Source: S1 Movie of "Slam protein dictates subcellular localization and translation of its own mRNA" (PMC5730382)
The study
The authors follow slam mRNA and the protein it encodes while the syncytial embryo turns into cells (cellularization, when plasma membrane furrows grow in between neighbouring nuclei). They use injected synthetic RNAs, transgenes, slam-deficient embryos and biochemistry to ask how the RNA and protein affect one another.

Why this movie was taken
To follow injected slam RNA live. Capped slam mRNA made in vitro and labelled with Rhodamine Red-X was injected into a wild-type embryo. The only signal (grey) is this RNA; there is no membrane, nuclear or protein marker, so furrows and nuclei are not labelled themselves. Single panel, Leica epifluorescence time-lapse, one image every 20 s; the printed clock (min:s) runs from 00:00 to 67:20. The movie starts in interphase 13, the interphase before the last syncytial mitosis. No scale bar is given; the orientation is not stated, but it appears to be a side view along the embryo edge.

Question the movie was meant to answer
Where does injected slam RNA go in the living embryo, and does its distribution change over time?

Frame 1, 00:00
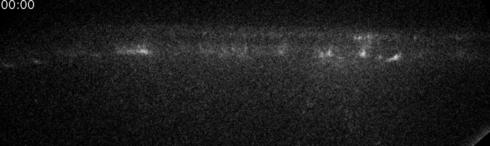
The Drosophila embryo at this stage is a syncytium: thousands of nuclei share one cytoplasm and lie in a layer just beneath the plasma membrane, above a yolky interior. In interphase 13, short transient furrows separate the nuclei. In other work they more than double in length from prophase through metaphase 13, then retract from anaphase [PMC5786337]. In interphase 14, new furrows grow inward between nuclei and enclose each one in a cell. Slam is an early zygotic protein needed for that ingrowth. From other work, it marks the furrow tip, the furrow canal, where it helps recruit RhoGEF2 and so promotes Rho1 signalling and actin assembly. Its mRNA accumulates there too, which raises the question of how message and protein depend on each other. Injected labelled RNA tests whether a mature transcript can find its place without being transcribed in the local nuclei.

At the start, part of the RNA is already concentrated in the cortical layer. It forms irregular clusters a short way below the surface, with a fainter signal nearer the surface, while the interior holds only a weak, even haze. The clusters lack the regular spacing expected of one site per furrow. They could be RNA bound to interphase 13 furrows or other cortical structures, RNA–protein aggregates, or uneven spread from the injection; without a membrane marker this frame cannot decide.

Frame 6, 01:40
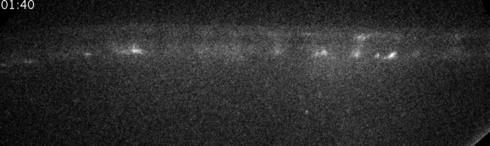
The RNA clusters keep their outlines and spacing through these 100 seconds while the whole deep row slides slightly along the embryo. All the large clusters shift the same way by about a quarter of their depth below the superficial signal. The patch nearer the surface does not shift with them. Free mRNA would be expected to diffuse out of such small patches in this time, so the deep RNA is probably tethered to a cortical structure, or packed into particles too large to diffuse, and carried by gentle cortical flow. The superficial patch appears fixed to something that does not share this flow. Persistence alone does not separate binding to interphase 13 furrows from aggregates left by the injection, and the spacing is still irregular.

The diffuse signal in the interior brightens, but the region outside the embryo brightens just as much, so this is a change in illumination and says nothing about RNA spreading from the injection site. The movie shows no sign yet of mitosis 13 or of a new RNA pattern, so the cortex is probably still in interphase.

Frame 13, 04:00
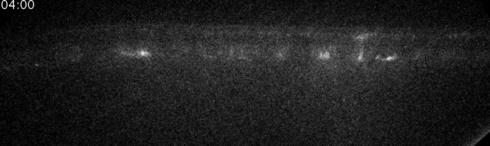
The slam RNA stays in the cortical layer, and the deep row slides back toward its starting position. At one site signal now spans part of the layer's depth: a deep cluster and the fainter patch above it are joined by a weak bridge, which narrows by 04:00 into an upright streak. This fits RNA lying along something that runs inward between nuclei, such as an interphase 13 furrow or the microtubules beside a nucleus. However, the deep cluster is sliding beneath a patch that does not move, so the two may only overlap here. Whether RNA travels between them, and in which direction, cannot be read, because both ends persist throughout. Faint short upright streaks also show in the weaker RNA between the major clusters, so cortical RNA may be following the layout of nuclei and furrows more widely.

The large clusters keep their order and remain irregularly spaced, so trapped aggregates remain possible. Clusters, haze and the background outside the embryo dim together by 04:00, so that dimming reflects illumination rather than RNA loss. No change yet marks mitosis 13.

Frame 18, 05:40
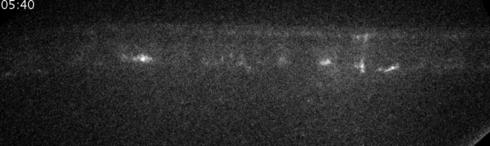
The deep RNA now moves inward as a layer. Clusters all along the cortex sink, about twice as far at the end holding the oblique cluster as at the opposite end, while the superficial patch stays at the same depth, so the gap between them widens. Clusters too large or tethered to diffuse would not sink together on their own; they are probably carried by a cortical structure or by the cytoplasm. Furrows lengthening from late interphase into mitosis 13 are one candidate. In other work this rapid second phase of ingression starts in prophase [PMC5786337]. A deepening border between clear cytoplasm and yolk is another. The graded start could reflect the mitotic waves that cross the embryo [PMC3813724]. A tilt or focus shift cannot be excluded, but it would not be expected to leave the superficial signal unmoved.

The link between the superficial patch and the deep streak is lost by 04:40: the patch resolves into small foci, and the streak stays compact. The neighbouring cluster becomes an oblique filament-like band, suggesting RNA stretched along a cortical structure. Spacing between clusters stays irregular, and no nuclear marker shows which phase this is.

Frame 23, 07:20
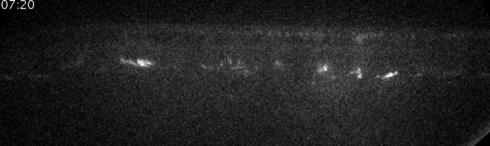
The deep RNA keeps sinking as one layer. The large clusters descend steadily by similar amounts while the superficial patch stays at the same depth and fades. This sustained separation argues against a simple tilt: the clusters are riding on something that moves inward relative to the surface.

One large cluster has drawn out along the layer, the oblique band remains elongated, and faint RNA traces a thin line at similar depth on both flanks. That line suits RNA lying at the border between clear cortical cytoplasm and yolk. Furrow tips that lengthen in step during mitosis 13 would also lie at one depth, so binding to furrows is not made less likely by it. The upright streak is now a short hook with a side arm, so it too is reshaped rather than dispersed.

The dotted row just below the surface looks clearer at 07:20, but its foci occupy sites already faintly marked at the start of the movie. It is therefore a standing feature coming into clearer view, not RNA newly arriving at the apical cortex or furrows.

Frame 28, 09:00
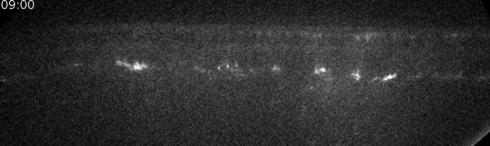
The deep RNA continues to sink slowly as a layer. Each large cluster settles a little farther inward while the superficial signal stays at its earlier depth, so lengthening furrows or a thickening cortical layer are probably still carrying the clusters. Clusters at one end of the field also shift slightly sideways while those at the other barely do, which suggests gentle cytoplasmic flow or stretching of the layer rather than transport of individual clusters.

The largest cluster keeps its compact core and trailing extension, and the oblique band persists, so most of this RNA remains tethered or aggregated. A fainter neighbouring group resolves into several small foci, most clearly around 08:00–08:40; these could be RNA granules, though focus may reveal them.

The dotted row near the surface looks hazier as the whole field brightens, but its foci stay at the same sites while the deep RNA shifts and sinks. They belong to something fixed, perhaps the eggshell or the outermost cortex, and show no furrow pattern forming. No RNA change yet identifies mitosis 13.

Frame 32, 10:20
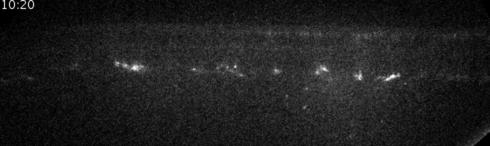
The deep RNA layer has nearly stopped sinking: its clusters settle only marginally and now lie about twice as far below the superficial band as at the start. Clusters toward one end still drift slightly along the embryo while the largest cluster shifts little or slightly the opposite way, consistent with mild stretching or flow of the layer. They keep their identities but change outline; one rearranges into a peaked, two-part shape, as expected of tethered or aggregated RNA on a deforming structure. The roughly six-minute descent since 04:00 is close to the time furrows take to lengthen before and during metaphase 13 in other work [PMC5786337], although nothing here marks membranes or nuclei.

Small RNA foci become visible inward of the layer from about 09:40, and several are present by 10:20. These may be RNA particles carried in the yolky cytoplasm, possibly shed from the layer, but none is seen detaching and some may simply enter focus.

The near-surface band dims along with the whole field and keeps its foci at the same sites, without regular spacing. It gives no sign of furrow assembly.

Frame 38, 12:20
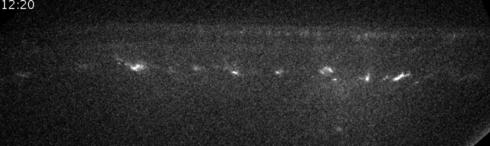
The deep RNA layer has stopped sinking, and its main movement is now along the embryo. Displacement is graded: the largest cluster hardly shifts, the middle ones move slightly, and the hook and oblique band move farthest, widening the gaps between them. This supports stretching or flow of the layer carrying RNA passively. One faint particle, followed in the interior from 11:00, drifts the opposite way and slightly outward. A circulation with opposing cortical and interior flow is possible; in other work flows driven by the cortex are strongest in cycles 4–6 and much smaller later [PMC10645513], and one particle is weak evidence that does not identify mitosis 13.

The group of small foci reorganises: its upper row is clearest around 11:00–11:20, then fades while a compact focus brightens just beneath. A weak spot below a neighbouring cluster also sharpens. RNA may be coalescing at the layer's inner boundary, although a focus change could exchange which particles are seen. The near-surface band keeps its irregular foci in place while the deep layer slides beneath it, without a furrow pattern.

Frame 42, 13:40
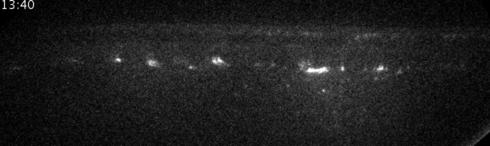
The deep RNA layer reverses in both directions at once: from about 12:40 it rises toward the surface and flows back along the embryo, opposite to its slow drift up to 12:20. The reverse flow is far faster and carries every large cluster, including the largest, by up to about half the layer's depth by 13:40. The near-surface foci move neither in depth nor along the embryo. Bulk movement of the cortex explains this better than stretching or transport of single clusters. In other work furrows retract from anaphase 13 [PMC5786337], and nuclei shift together along the embryo after metaphase and after anaphase [PMC3813724]. The cortex is therefore probably in anaphase of mitosis 13, although nothing here marks nuclei or spindles. The unmoved surface foci probably sit on the eggshell or another static layer rather than on furrows.

RNA also regroups. Beneath the peaked cluster, faint streaks at 13:00 become two patches at 13:20 and a continuous bar at 13:40, while the largest cluster shrinks to a small spot. The bar may be coalescing RNA, but its sharpening from haze also fits out-of-focus RNA carried into the focal plane, and the shrinkage its exit. A few interior particles drift the same way.

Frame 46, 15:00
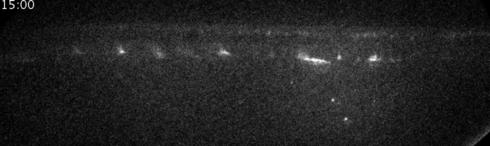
The deep RNA layer continues to rise toward the surface, by similar amounts at every large cluster, while the superficial band stays where it is. RNA travelling singly along microtubules would hardly keep such step, so the clusters are probably still borne by retracting furrows or by a thinning cortical layer.

Flow along the embryo turns around: all clusters continue the drift begun at 12:40 until about 14:00, pause, then start back by 15:00, with one end leading. The spacing between them consequently shortens, reversing the stretching seen earlier. Such reversals fit the collective nuclear displacements that follow metaphase and anaphase in other work [PMC3813724], so mitosis 13 is likely but still unmarked.

The bar stays intact, thinning and tilting into a tapered streak, as cohesive RNA deformed by the layer might. Two interior particles move separately from it: one sinks after 14:20 as the clusters rise, while a deeper one drifts outward. Yolky cytoplasm is thus probably moving differently from the cortex. The near-surface foci keep their sites through this whole excursion, which again suggests attachment to something outside the flowing cortex.

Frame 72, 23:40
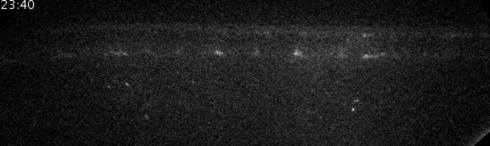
The deep RNA layer stops rising by about 16:20, back at its starting distance below the near-surface band, and then holds a nearly constant depth while its flow along the embryo turns once more. All clusters first move together in the direction begun at 15:00, turn back after about 16:20–18:00, then slow to a near halt by 22:20. This supports bulk cortical flow carrying the RNA. A descent, a return to the same depth and damped sliding are what furrow growth and retraction through mitosis 13, then early interphase 14, would produce, but the RNA gives no direct sign of either phase.

The bar becomes a diffuse patch by 16:20 and then a compact spot, so it either broke up or left focus. Clusters generally dim without a matching gain in the layer, probably through bleaching, RNA loss or dispersal.

Several clusters are now fairly evenly spaced, but the gaps are about twice the layer's depth, probably too wide for one site per furrow. An upright streak between the superficial and deep layers at 18:00 is brief. Interior RNA particles are few until about 22:00 and then become more frequent, with several visible at once by 23:40. None is seen leaving the layer, so they may enter from other depths or the injection site.

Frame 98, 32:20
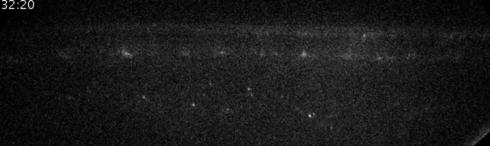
The cortical layer is now almost still. The deep RNA clusters keep the same depth throughout and creep only slightly along the embryo, so the earlier flow has largely died away. A quiet cortex fits early interphase 14, when furrow ingrowth is slow in other work, but the RNA shows no inward-moving front.

The clusters go on dimming. The elongated one holds together until about 28:00, then breaks into faint foci, and other weak foci are visible between the main clusters. RNA may be spreading along the layer, but bleaching and focus also alter such dim signals. These extra foci weaken the earlier impression of regular cluster spacing.

RNA particles in the interior go on increasing until about 26:00 and then stay common. Those that can be matched tend to move inward, most clearly early on and at 31:00–32:20. Their movement beneath a stationary layer supports separate yolk flow, probably carrying them passively. None is seen leaving a cluster. The near-surface foci keep the sites they held before and during the cortical flow, so they show no furrow pattern forming.

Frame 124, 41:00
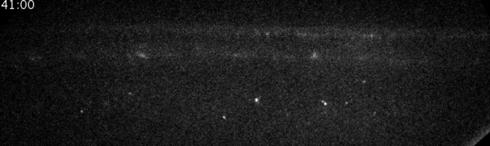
The cortical layer stays quiet but loses more of its deep RNA. Two deep clusters remain compact; the others fade to haze, one after 36:40. The survivors creep steadily along the embryo and sink only marginally, so residual cortical flow is probably carrying them.

Small foci near the surface do not follow that creep. They sit at the same sites they have held since before the flows of 12:40–18:00, when the deep layer slid back and forth beneath them. New RNA collecting at young furrow canals would be expected to appear during this interval and to move with the cortex. These foci do neither, so they are probably attached to the eggshell or another static surface, and may not be RNA in the cytoplasm at all. Nothing shows that they come from the deep clusters.

Interior RNA particles remain bright as the clusters fade, so uniform bleaching alone is an unlikely explanation, although fresh particles may drift in. They come and go in varied directions, so the inward trend noted earlier does not hold as a general movement.

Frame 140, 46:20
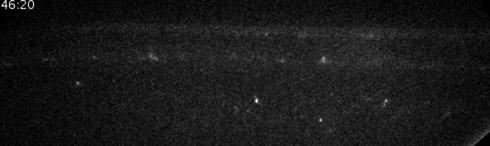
The cortex stays quiet, and its deep RNA moves while the near-surface signal does not. The two surviving deep clusters creep steadily along the embryo and begin to sink a little faster than before, while the foci near the surface keep their long-held places. The cortical layer may be deepening again as its base slides; in other work furrow canals advance slowly early in interphase 14, and yolk-free cytoplasm deepens during cellularization. The near-surface foci flicker together with the whole field, so their brightness carries no information about RNA. As fixed landmarks they show that the clusters' sinking is real.

Interior RNA particles move both ways. One drifts outward from about 42:40 and approaches the deep layer by 46:20, without joining it. Elsewhere, one particle moves inward while a close neighbour moves outward, until they lie almost side by side. A single uniform yolk flow, which I favoured earlier, cannot explain this: motors on microtubules might, but so might local eddies or flows at different focal depths. The brightest particle merely wanders.

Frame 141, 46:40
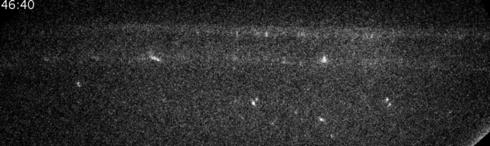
The cortex holds its arrangement over these 20 seconds: the two deep slam RNA clusters stay at the same depth and almost the same place. For this one frame the whole field, including the region outside the embryo, is nearly twice as bright. The brighter clusters, the fuller deep row and the short upright streaks near the surface are therefore no evidence of RNA recruitment. The streaks lie at the sites of the long-standing surface foci.

The interior RNA shifts a little more. The brightest particle now appears as a close pair. Farther along the embryo a second pair shows more clearly, but its two members were already distinct at 45:20 and merely come close together and separate again. A third particle becomes slightly elongated. Independent neighbouring granules tumbling in the yolk explain this better than one granule splitting. Their shifts are small and show no shared inward or outward direction, so directed transport toward the cortex remains unproven.

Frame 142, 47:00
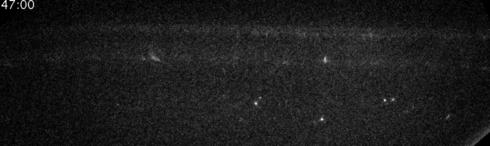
The cortex stays quiet, with both surviving deep slam RNA clusters at the same depth and almost the same place. They look dimmer because the whole field has returned to its usual brightness; relative to the haze they are unchanged, so no RNA loss is involved. The near-surface streaks fade for the same reason, and the foci beneath them remain at their usual sites. They give no evidence for RNA on shallow furrows.

The interior RNA is more mobile. Both close pairs remain double, and the members of the pair farther along the embryo are now nearly twice as far apart and lie side by side at equal depth. These are probably separate RNA particles moving independently or turning in local yolk flow. Their separation runs mainly along the embryo, not toward the cortex. Another particle barely moves, one disappears and another becomes clearer near the edge of the field, as exchange through the focal plane would produce.

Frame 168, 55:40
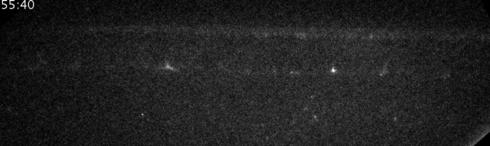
The cortical layer is deepening again, about twice as fast as in the minutes before 47:00. Both surviving deep slam RNA clusters sink steadily together while the near-surface foci stay fixed, so the gap between them widens by roughly 40%. In other work, yolk-free cytoplasm deepens and nuclei elongate during interphase 14, so the clusters may be riding on its inner border. An advancing furrow front would also move inward and gain speed: in other work ingression turns from slow to fast roughly 30 min into cellularization [PMC4958320]. These sparse clusters predate this phase, however, and creep along the embryo at unequal rates.

Weak RNA foci descend at the same depth, and another group emerges from about 50:00, becoming an upright streak by 55:40. Gradual recruitment or entry into focus could explain it.

Several interior particles, including remnants of both pairs, move inward faster than the layer until they fade, while others hover. Yolk flow could carry them, but motor transport remains possible.

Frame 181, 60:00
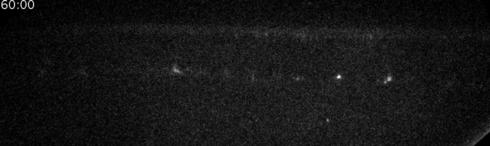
The deep slam RNA continues inward while the near-surface RNA stays put, so the cortex is still being remodelled in depth. Both long-lived clusters and the newer streak sink steadily, moving away from surface foci that recur at the same sites. The sinking is graded along the embryo: the elongated cluster descends about half as far as the other two, so the layer deepens unequally or also tilts.

Weak foci between the clusters now form a broken row at nearly the same depth. I should give a furrow front more weight than I did at 55:40: in other work, furrow canals descend together in interphase 14, and RNA held at them could look like this. Spacing is still uneven, and RNA on the yolk border remains possible.

The streak condenses into a brighter two-part body, probably through compaction or recruitment, though focus could contribute. A bright interior particle moves outward until 58:00, then inward, so yolk particles still show no consistent transport toward the cortex.

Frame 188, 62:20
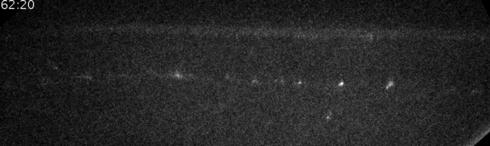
The deep slam RNA is now moving inward as an aligned front. All three large bodies sink by similar amounts while a near-surface focus keeps its place, so the depth between them grows by roughly 15% in just over two minutes. The elongated cluster no longer lags, which argues against the persistent tilt I considered at 60:00.

Weak foci between them also descend, somewhat less far, and fall more closely into line. Foci recur from about 61:20, and one sharpens by 62:20, filling the row. Several gaps are now similar and two are about double, as expected if only some furrow sites hold RNA. This favours RNA riding on furrow canals, but gaps near half the layer's depth seem wide for neighbouring cells, and the yolk border remains possible. The brightest body becomes oblique, perhaps by stretching or turning.

In the yolk, a second particle appears beside the existing one and approaches it, without joining the front. The row's fuller look is therefore not evidence of RNA delivery from the interior.

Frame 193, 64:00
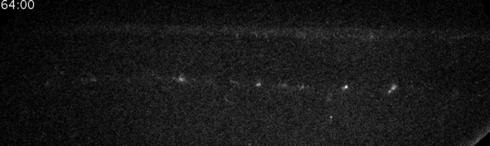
The deep slam RNA keeps moving inward as one front, and its weak members now keep pace. The large bodies and the foci between them sink by similar amounts while the near-surface focus stays put, so the separation grows by a further 7–10%. This strengthens the idea that they share one structure, probably the furrow canals. However, the whole row also slides along the embryo about as far as it sinks. Furrows would have to lean slightly to allow this, whereas a yolk border could simply shear, so both remain possible.

RNA in the row is not static: one weak focus becomes clearer, while a nearby one splits into a few puncta at 63:40 and then fades, by local rearrangement or passage through focus.

The two yolk particles separate again. One moves outward, more than halving its distance to the front before it dims, while the other wavers with little net movement. Motor transport could carry the first, but local flow could too, and it does not join the row.

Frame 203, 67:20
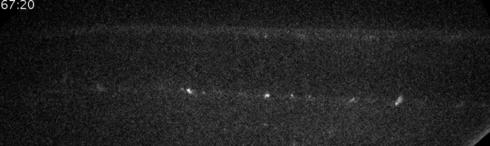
The deep slam RNA ends the movie still moving inward as one front, and it is speeding up. Large bodies and weaker foci sink together while the surface band does not move, so their separation grows by about a quarter in 3 min 20 s. The rate is about half again that of the preceding minutes and more than three times that between 47:00 and 55:40. The bodies keep nearly the same spacing, so they are probably carried on one structure. In other work, furrow canals advance slowly and then fast in interphase 14 [PMC5786337], making them the likeliest carrier. The row still slides along the embryo, though less than it sinks, and its gaps remain uneven; a descending yolk border is not excluded without a membrane marker.

Within the front, one compact body fades to an oblique streak after 65:00 while another brightens after 66:20; rearrangement or passage through focus could explain both. A yolk particle appearing just beneath the front at 66:20 moves inward faster than the front and dims. It is not seen detaching, and the movie ends without showing RNA delivered from the yolk to the front.

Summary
The syncytial *Drosophila* embryo keeps its nuclei in a cortical layer above yolk and later separates them with ingrowing furrows. In other work, Slam marks the furrow tips. Here, injected slam RNA is already in irregular deep cortical clusters at 00:00, below a weaker superficial band whose foci barely move in 67 minutes. From about 04:00 the clusters sink together to twice their depth by 10:20, pause, then from 12:40 rise to their starting depth by about 16:20. The rise coincides with a reversal of flow along the embryo, followed by damped sliding until about 22:20. Furrows lengthen before and during metaphase 13 and retract from anaphase [PMC5786337], and nuclei shift collectively after metaphase and anaphase [PMC3813724], so this is probably mitosis 13, though unmarked. Until about 41:00 the deep layer hardly changes depth, several clusters fade, and RNA particles move in varied directions in the interior. The deep RNA then sinks at a steadily increasing rate. Weaker foci join the large bodies in a broken row that ends at 67:20 more than twice as deep below the band as at 47:00. This probably reflects cellularization, passing from slow to fast ingression, with RNA carried on furrow canals.

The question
The movie answers this partly. Injected slam RNA concentrates in the deep cortical layer and, later, also in interior particles (00:00, 23:40, 47:00); whether the fixed superficial band is RNA is uncertain. Its distribution clearly changes: deep clusters descend and return (00:00, 10:20, 23:40), many fade (47:00), and the remaining and newly visible foci descend as an accelerating row (55:40–67:20). The time course of depth is the best evidence for RNA at furrow tips. Against it, the row does not advance between about 17:00 and 32:20, when young furrows should grow slowly, and uneven gaps show no one-site-per-furrow pattern. Without a membrane marker, a moving yolk border is not excluded. The movie does not show how RNA arrives, whether Slam protein is required, or whether other RNAs behave differently.

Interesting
1. Deep RNA stays clustered through a descent, a return to the same depth and flow reversals before 23:40. A furrow-bound scaffold might hold it through mitosis 13. I am confident of the collective movement and its timing, fairly confident of the phase, unsure of the scaffold. Image RNA with histone, membrane and yolk markers, with and without Slam.

2. Interior particles become common from about 22:00–26:00, move independently, and are sparse after about 58:00, partly because the descending row leaves less interior in view. They could be motor-driven granules or RNA carried by yolk flow. Their independence is fairly certain; the cause is not, and focus affects their number. Track them in three dimensions beside inert beads, with microtubules or dynein inhibited.

3. Superficial foci keep their sites while the cortex beneath slides back and forth by about half its depth and the deep row later descends. They are probably eggshell signal or dye stuck to a static surface, rather than an RNA pool on furrows. Their immobility is clear, their identity is not; a strongly anchored outer cortex remains possible. Compare uninjected embryos and control RNA, with a membrane marker.

